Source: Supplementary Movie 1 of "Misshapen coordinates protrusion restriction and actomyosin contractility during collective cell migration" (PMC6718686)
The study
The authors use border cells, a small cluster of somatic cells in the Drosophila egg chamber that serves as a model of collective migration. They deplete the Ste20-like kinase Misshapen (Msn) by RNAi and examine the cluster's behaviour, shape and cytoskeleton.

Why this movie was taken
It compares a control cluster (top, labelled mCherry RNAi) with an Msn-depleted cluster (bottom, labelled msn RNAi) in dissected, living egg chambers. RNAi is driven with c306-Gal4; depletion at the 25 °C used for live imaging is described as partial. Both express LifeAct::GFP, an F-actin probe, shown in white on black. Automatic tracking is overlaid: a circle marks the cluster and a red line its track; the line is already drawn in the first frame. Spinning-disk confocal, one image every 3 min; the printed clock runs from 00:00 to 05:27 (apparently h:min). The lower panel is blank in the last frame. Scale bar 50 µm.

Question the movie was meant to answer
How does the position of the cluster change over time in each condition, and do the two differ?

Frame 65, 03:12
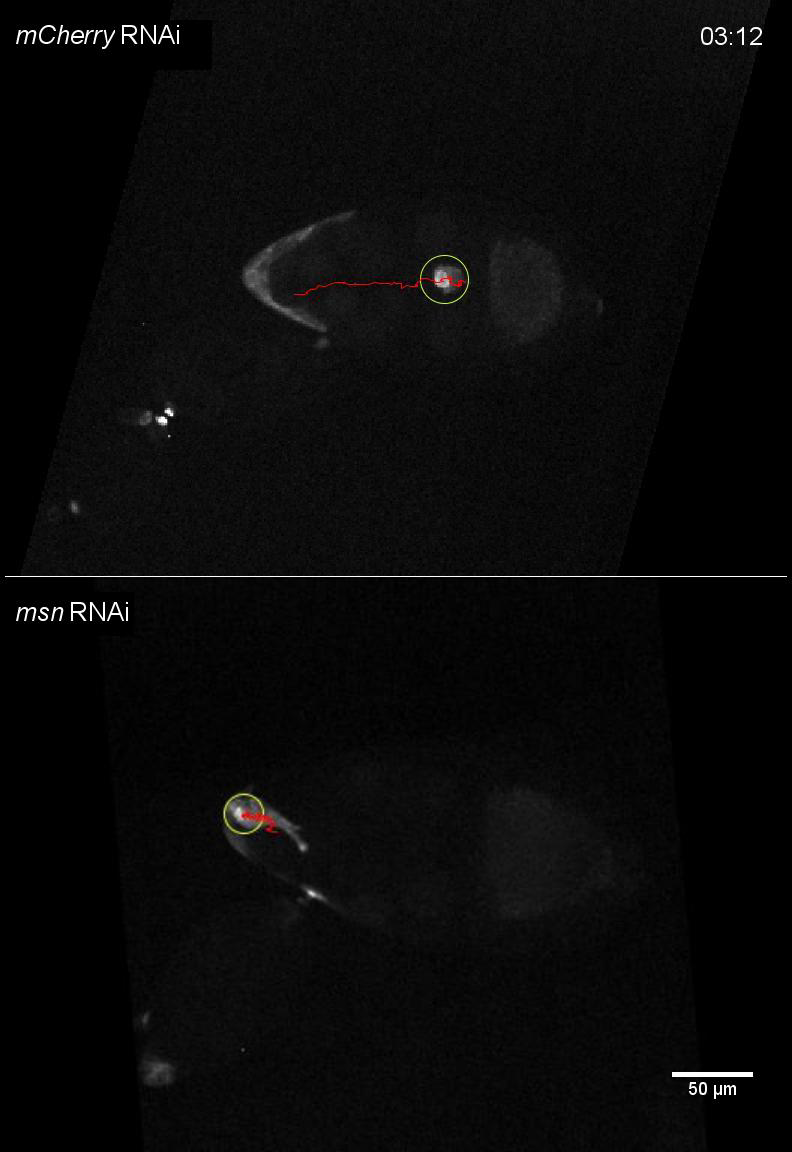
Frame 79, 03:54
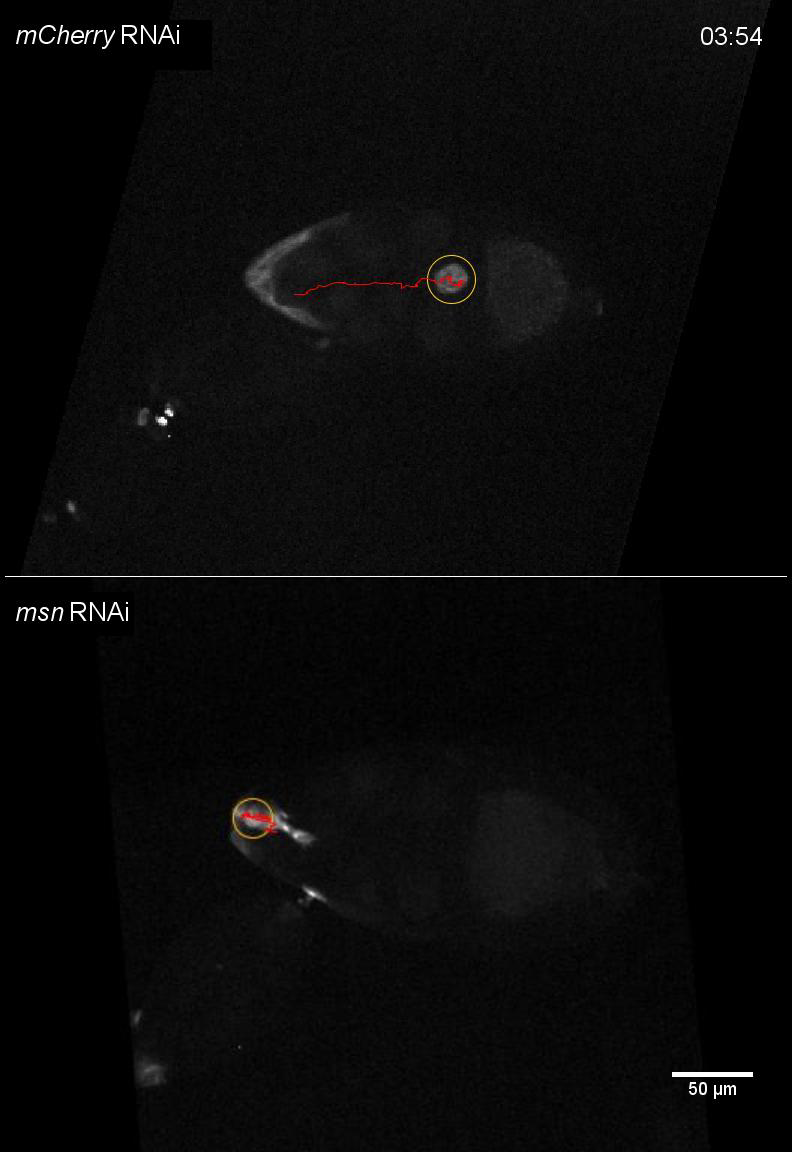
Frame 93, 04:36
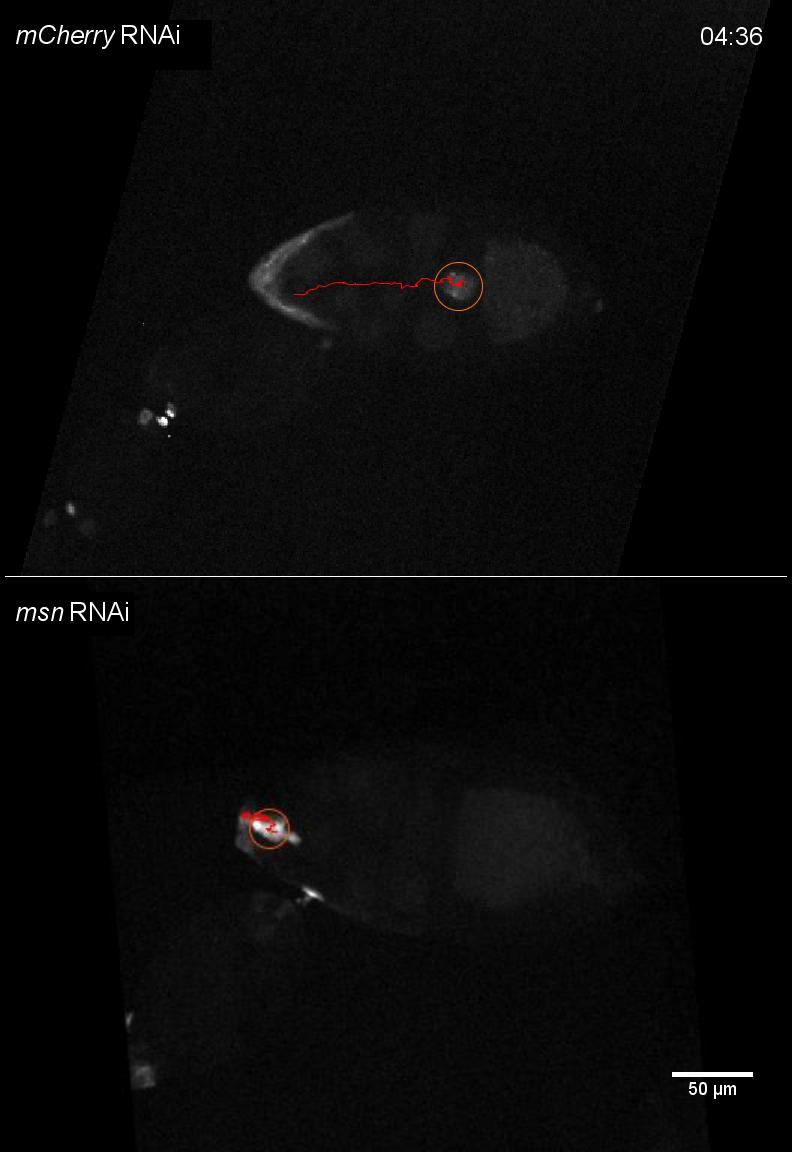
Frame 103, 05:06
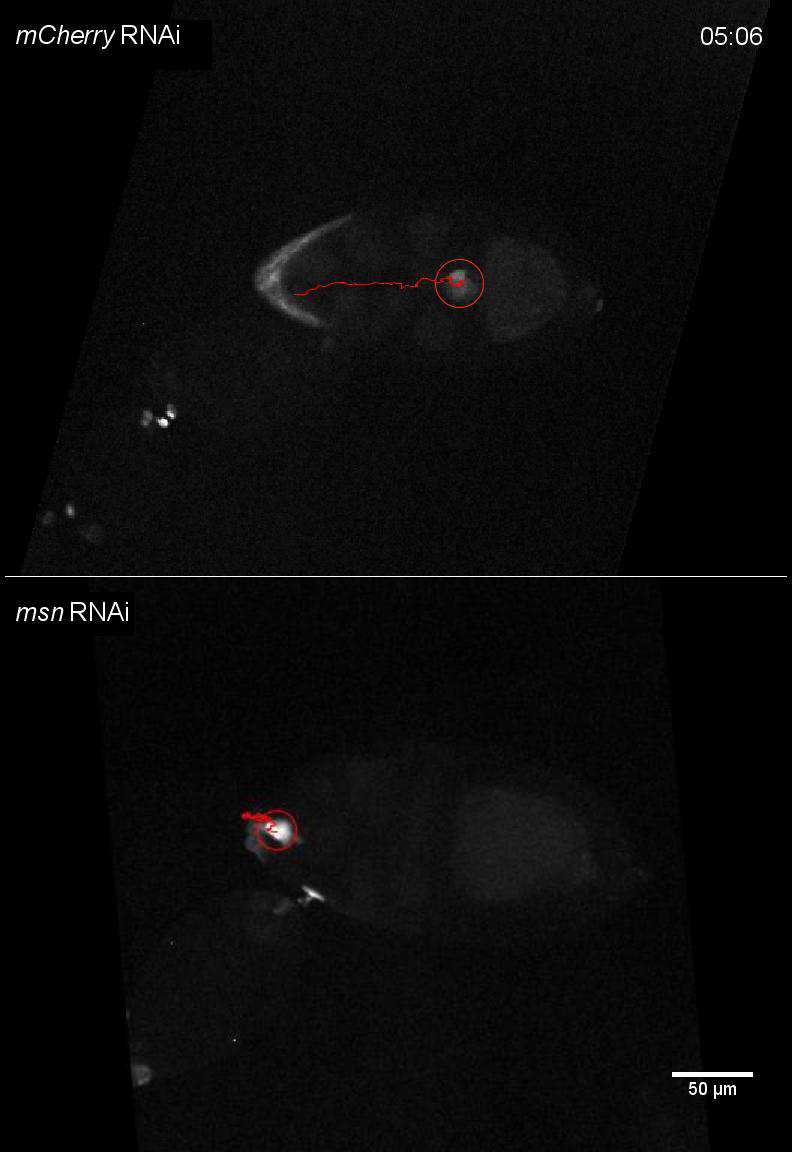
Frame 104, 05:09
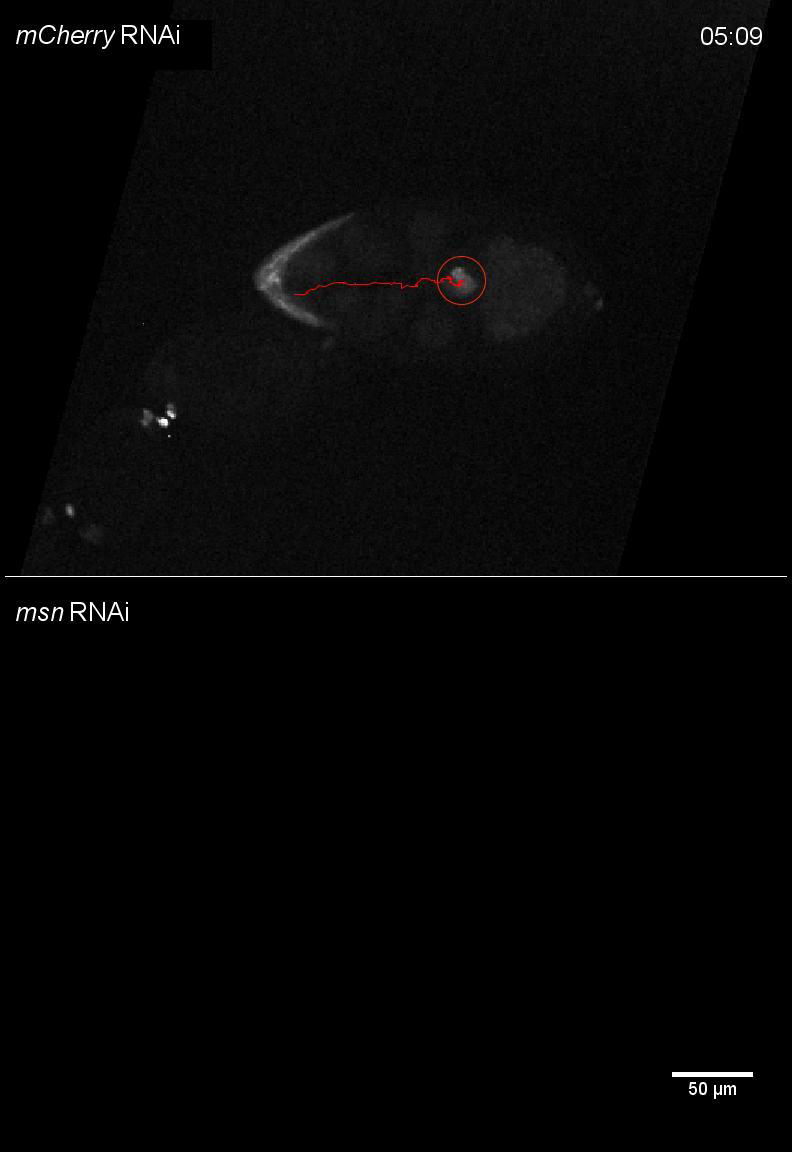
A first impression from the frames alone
The long process shortens mainly because its rear comes forward while its tip nearly holds, so it may be late traction, not simple withdrawal. Seen: the process tip moves back only about 8 µm from about 03:54 to 04:36 and then changes little. The bright body comes forward clearly farther, from beside the anterior tip to the process base, with its largest step at 04:00-04:09. The bright mark on the lower lateral epithelium barely moves over the same period. Inference: the distal end may be gripping nurse cells while cortical contraction or flow draws the rear toward it. The earlier notes read this as retraction and failed traction; this reading suggests the cells can grip and pull, but against a tether or too late. Alternatives: F-actin or cytoplasm flows into the base without whole cells moving, or the inward-moving anterior pole carries the body.

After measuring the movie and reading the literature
Stuck cell cluster's actin shifts into its arm
In one fly egg chamber, a cluster of cells that had stayed at the front shifted its bright actin signal forward into its own long arm while the arm's tip stayed out; the tip then pulled back, and after that the signal gained almost nothing on the chamber's front end, which was itself moving inward.

The Msn-depleted cluster sits at the front of its egg chamber and sends a long process between the nurse cells. The first reader saw the process shorten mainly because its rear came forward, and proposed late traction. No test that traction needs can be run here: there is no nuclear, membrane or myosin marker, and nothing was cut. Everything below concerns one event in one chamber.

The shortening is real, but it is two events in sequence. In the first (02:48-04:06) F-actin signal leaves the pole and builds up at the process base, with the total near constant, while the tip extends and stays near 43-46 µm. Measured against the pole, the signal centroid gains 6.6-11.2 µm in 8 of 8 analysis variants. In the second, the tip withdraws about 9 µm by frame 99, while the centroid gains nothing from frame 83 to 97 in 8 of 8 variants. The authors' circle slips back about 4 µm between frames 85 and 95.

The measures disagree in the interval the first reader named, 03:54-04:36. The circle gains 9.0 µm on the pole against 7.5 µm of tip loss, which favours the reader; the centroid gains at most 1.1 µm, which does not. The circle may partly have followed a brightness change, since the base was bright well before it jumped. I cannot settle this.

The stationary lateral mark misleads. The anterior pole moves inward 5.8 µm by frame 93 and 9.2 µm by frame 101, and the oocyte front moves about 15 µm the other way by frame 93. Forward drift of the body after frame 83 is essentially pole motion. The circle also began 9.2 µm ahead of the pole reference and slid back early, so its net gain over five hours is 1.2 µm.

The nearest published account that I opened describes wild-type border cells whose cluster body moves toward a large protrusion before detaching. The first phase looks like a late, incomplete version of that step; flow of F-actin without cells moving is nearly as likely. The second phase looks like ordinary withdrawal.

The source paper reports attachment defects, long-lived protrusions and weak retraction; I found no account of this sequence. None of three other movies repeats it in full; the other msn-only chamber does not show it. I rate it a modest new case of a known behaviour, with traction untested.

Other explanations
(a) Gripping tip pulls the rear forward: about 20%. For: tip holds during phase 1; by the circle the body gains +9.0 µm on the pole against 7.5 of tip loss (f79-f93), so the proposer's refuter is not met by that measure. Against: by the centroid (8 of 8 variants, at most +1.1) it is met; no gain during f85-f97. (b) F-actin or cytoplasm flow without whole cells moving: about 40%, overlaps the leading reading and cannot be separated from it with LifeAct. (c) Passive carriage by the inward-moving pole: accounts for about 4 of 13 µm of centroid advance in f57-f83, and for essentially all forward drift after f83. (d) Tilt or focus change: about 15%; chamber shape and oocyte outline change though total cluster signal is steady; no z data here. (e) Simple withdrawal throughout: rejected for phase 1, fits phase 2. (f) Tracker jump following brightness: plausible part of the f81-f83 step, untested. Probabilities overlap.

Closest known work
Nearest opened: PMC9519887, wild-type delamination: extensions "progressively elongate and contract, eventually forming a large protrusion, and the body of the cluster moves toward the protrusion and finally detaches"; extensions that never retract are taken to lack traction machinery. Same: body moves toward a large protrusion. Left as new: only that one partly Msn-depleted cluster shows a similar signal shift late and then loses the process without detaching in view. PMC6718686 (source, opened): attachment, long protrusions, weak contractility. PMC9556596, PMC7200163: search abstracts only. Fulga and Rørth 2002 (grapple-like long extension): from memory, not found, a lead only.

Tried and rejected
Smoothing under the red overlay: centroid and rear edge unstable, e.g. it fell 22.7 to 14.3 between f84 and f95 where the overlay-excluded centroid barely moved. First circle fit locked onto the static line; redone. Rear-edge thresholds interrupted by the circle, not used. Posterior registration gave 3-9 µm shifts in a region that changes shape, not used as rigid drift. Upper pole edge failed from f93; lower cap edge used. Mask-bias test: applying the late mask to f69 moved the centroid from 4.7 to 3.6, and the early mask on f93 from 15.1 to 15.3; a common mask on all frames cut the phase 1 gain from 8.9 to 6.6. My earlier statement that the proposer's refuter was nearly met by the circle is withdrawn: the circle goes against it.

